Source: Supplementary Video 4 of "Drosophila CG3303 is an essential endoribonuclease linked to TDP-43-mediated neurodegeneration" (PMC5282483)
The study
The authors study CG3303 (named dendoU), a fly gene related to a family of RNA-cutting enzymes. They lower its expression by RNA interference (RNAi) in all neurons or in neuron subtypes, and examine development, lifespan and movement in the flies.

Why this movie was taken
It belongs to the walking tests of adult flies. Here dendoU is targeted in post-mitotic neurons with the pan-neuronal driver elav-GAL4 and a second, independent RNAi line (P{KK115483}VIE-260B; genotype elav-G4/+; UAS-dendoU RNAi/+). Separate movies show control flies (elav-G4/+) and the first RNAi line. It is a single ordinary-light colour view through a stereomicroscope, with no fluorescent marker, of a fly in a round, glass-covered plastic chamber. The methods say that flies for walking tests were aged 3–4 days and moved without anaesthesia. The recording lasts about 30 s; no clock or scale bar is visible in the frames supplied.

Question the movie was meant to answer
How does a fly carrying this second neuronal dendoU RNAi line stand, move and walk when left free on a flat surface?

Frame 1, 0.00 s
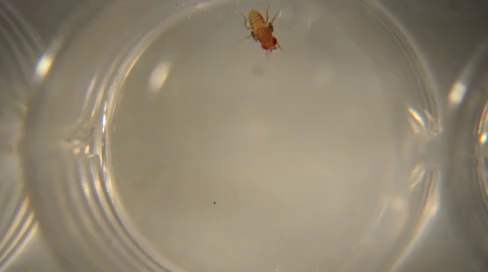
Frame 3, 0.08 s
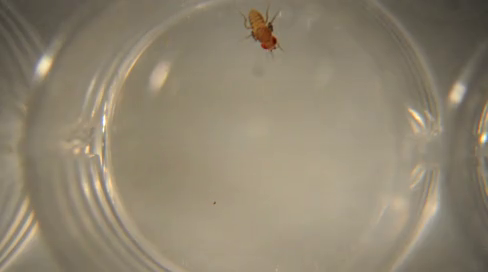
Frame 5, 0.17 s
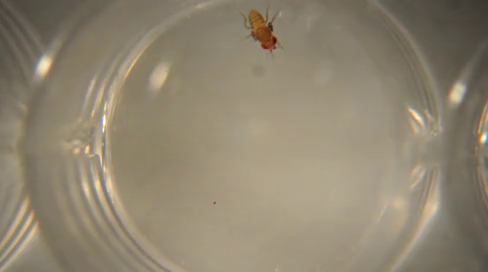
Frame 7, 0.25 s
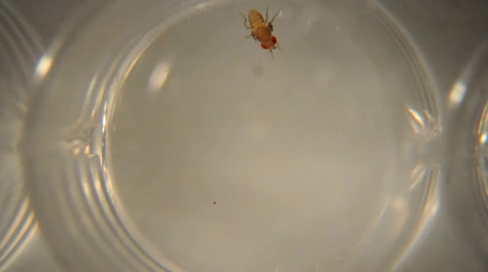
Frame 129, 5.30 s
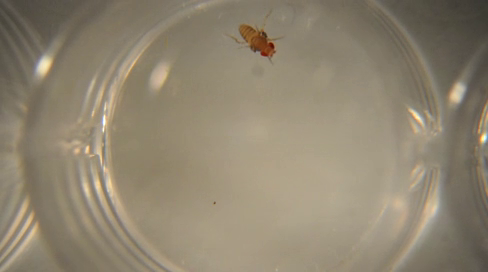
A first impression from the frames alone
Neuronal dendoU RNAi fly has short, dark, unexpanded wing pads. The frames show a fully exposed banded abdomen with no wing blades and a dark pad at the wing hinge throughout; the left pad is the clearer one. The pads move on a hinge, so they are wings and not debris. The background mentions only walking. Wing expansion after eclosion is known to need bursicon from CCAP neurons. By inference, dendoU may be needed in peptidergic neurons or in the motor programme for expansion, or this KK line may carry the 40D insertion, which with elav-GAL4 blocks wing inflation. According to the earlier notes, the first RNAi line shares the pads and the driver control does not. That favours a target effect, but this movie alone cannot establish it.

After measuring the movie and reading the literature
Fly's wings never unfolded; paper already reports it
The one fly in this walking test has short, dark wings that are not unfolded, a defect the paper itself describes and pictures for this same fly line, although an unwanted side effect of this RNAi collection was not ruled out.

A newly emerged fruit fly normally spreads its folded wings soon after eclosion, a step needing bursicon (established knowledge). The tests that would settle cause here, rescue, a 40D-only control and genotyping, cannot be run on a movie and were not found in what I read of the paper. One test the reader proposed had already been done and came out against it: knockdown in CCAP or bursicon neurons, with four drivers, gave normal wings, and bursicon transcripts were unchanged.

What is seen is simple. The single fly in this movie has a bare, banded abdomen and short dark pads beside the thorax. The left pad was detected in 85% of 363 frames and keeps its place on the body. The right was detected in only 25%, none after the second of six blocks, although a paler stub remains visible by eye. Hinge motion is plausible but not proven.

Other movies agree by eye. In one frame of Video 3, the GD dendoU line, 6 of 7 scorable flies have clear pads and the seventh probably does. In Video 5, dTDP-43 RNAi, 2 of 2 do. In the driver-control and CG2145 movies no pads were seen; at least 6 of about 11 and 5 of about 13 flies show expanded blades, the rest being hidden. An automatic dark-pixel score failed to separate these movies.

The paper reports the finding. It describes unexpanded wings, says the second line shows the same phenotype and cites this movie. Supplementary Fig. 4a pictures exactly this genotype with the pads arrowed; Fig. 4c and Fig. 5a show them with the first set of flies and the cholinergic driver. Supplementary Table 2 lists 100% immature flies for both drivers. Supplementary Fig. 6 concerns dTDP-43 only.

Failure of wing expansion is therefore the best reading, about 95%. Loss of dendoU as its main cause in this KK fly is an inference, about 60%. The authors' cholinergic-input mechanism is also inferred. The reader's 40D caution stands at about 30%: such insertions stop wings inflating with elav-gal4[155], the study lists elav[C155], and the msn control does not test it. The GD flies argue against it as the whole story. The shared pads in dTDP-43 RNAi flies show the sign is not specific to dendoU. Fly age is uncertain, since median life was 2.05 days against a stated 3-4 days of ageing.

Nothing in the observation is new beyond PMC5282483; a known control question remains, so interest is low.

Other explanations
1) 40D/tiptop artefact as a full or partial cause in this KK line, about 30%. For: 40D insertion with elav-gal4[155] gives non-inflating wings; this study lists elav[C155]; 9 of 39 KK lines carried both sites and 38 of 150 enhanced in a screen linked to 40D. Against: Video 3 uses a GD line, which 40D should not explain (inference from library design); no genotype of v109080 found. The msn test addresses sequence off-targets, not 40D. 2) Young fly not yet expanded, about 5%. For: median life 2.05 d in the survival assay against stated 3-4 d ageing, so age is unclear. Against: the still shows the same state and Supplementary Table 2 gives 100% immature pan-neuronally, though that table does not name the RNAi line. 3) Mechanical damage or stuck wings, about 3%. For: knockdown flies often stick in medium. Against: pads in all 7 scorable flies (1 only probable) in one Video 3 frame. 4) Debris or legs, below 1%: the left pad holds its place on the body.

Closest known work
PMC5282483 (opened; the source): same genotype, structure and conclusion, plus the CCAP/bursicon test with a negative result. Nothing in the observation is left as new; only a 40D test is missing. PMC4735554 (passages opened): 40D insertion in KK lines causes non-inflating wings with elav-gal4[155]; v109080 not named in passages read. PMC5500141 (passages opened): shep RNAi in peptidergic neurons gives unexpanded wings; other gene and driver. PMC6936260 (passages opened): research paper on opa, CCAP neurons and adult maturation; other gene. PMC3766182 and PMC12192051 (passages opened): TBPH studies, no unexpanded wings in the passages returned. Vanden Broeck 2013 seen only as a reference.

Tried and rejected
Cross-movie dark-pixel count: failed, values in winged controls exceeded this movie; replaced by body-frame tracking here and by-eye counts elsewhere. Automated right-pad loss after block two: not taken as biological, since a paler stub remains. Hinge motion: angle too noisy to prove. CCAP/bursicon requirement: contradicted. Searches for 40D status of v109080 or v104401: nothing specific.

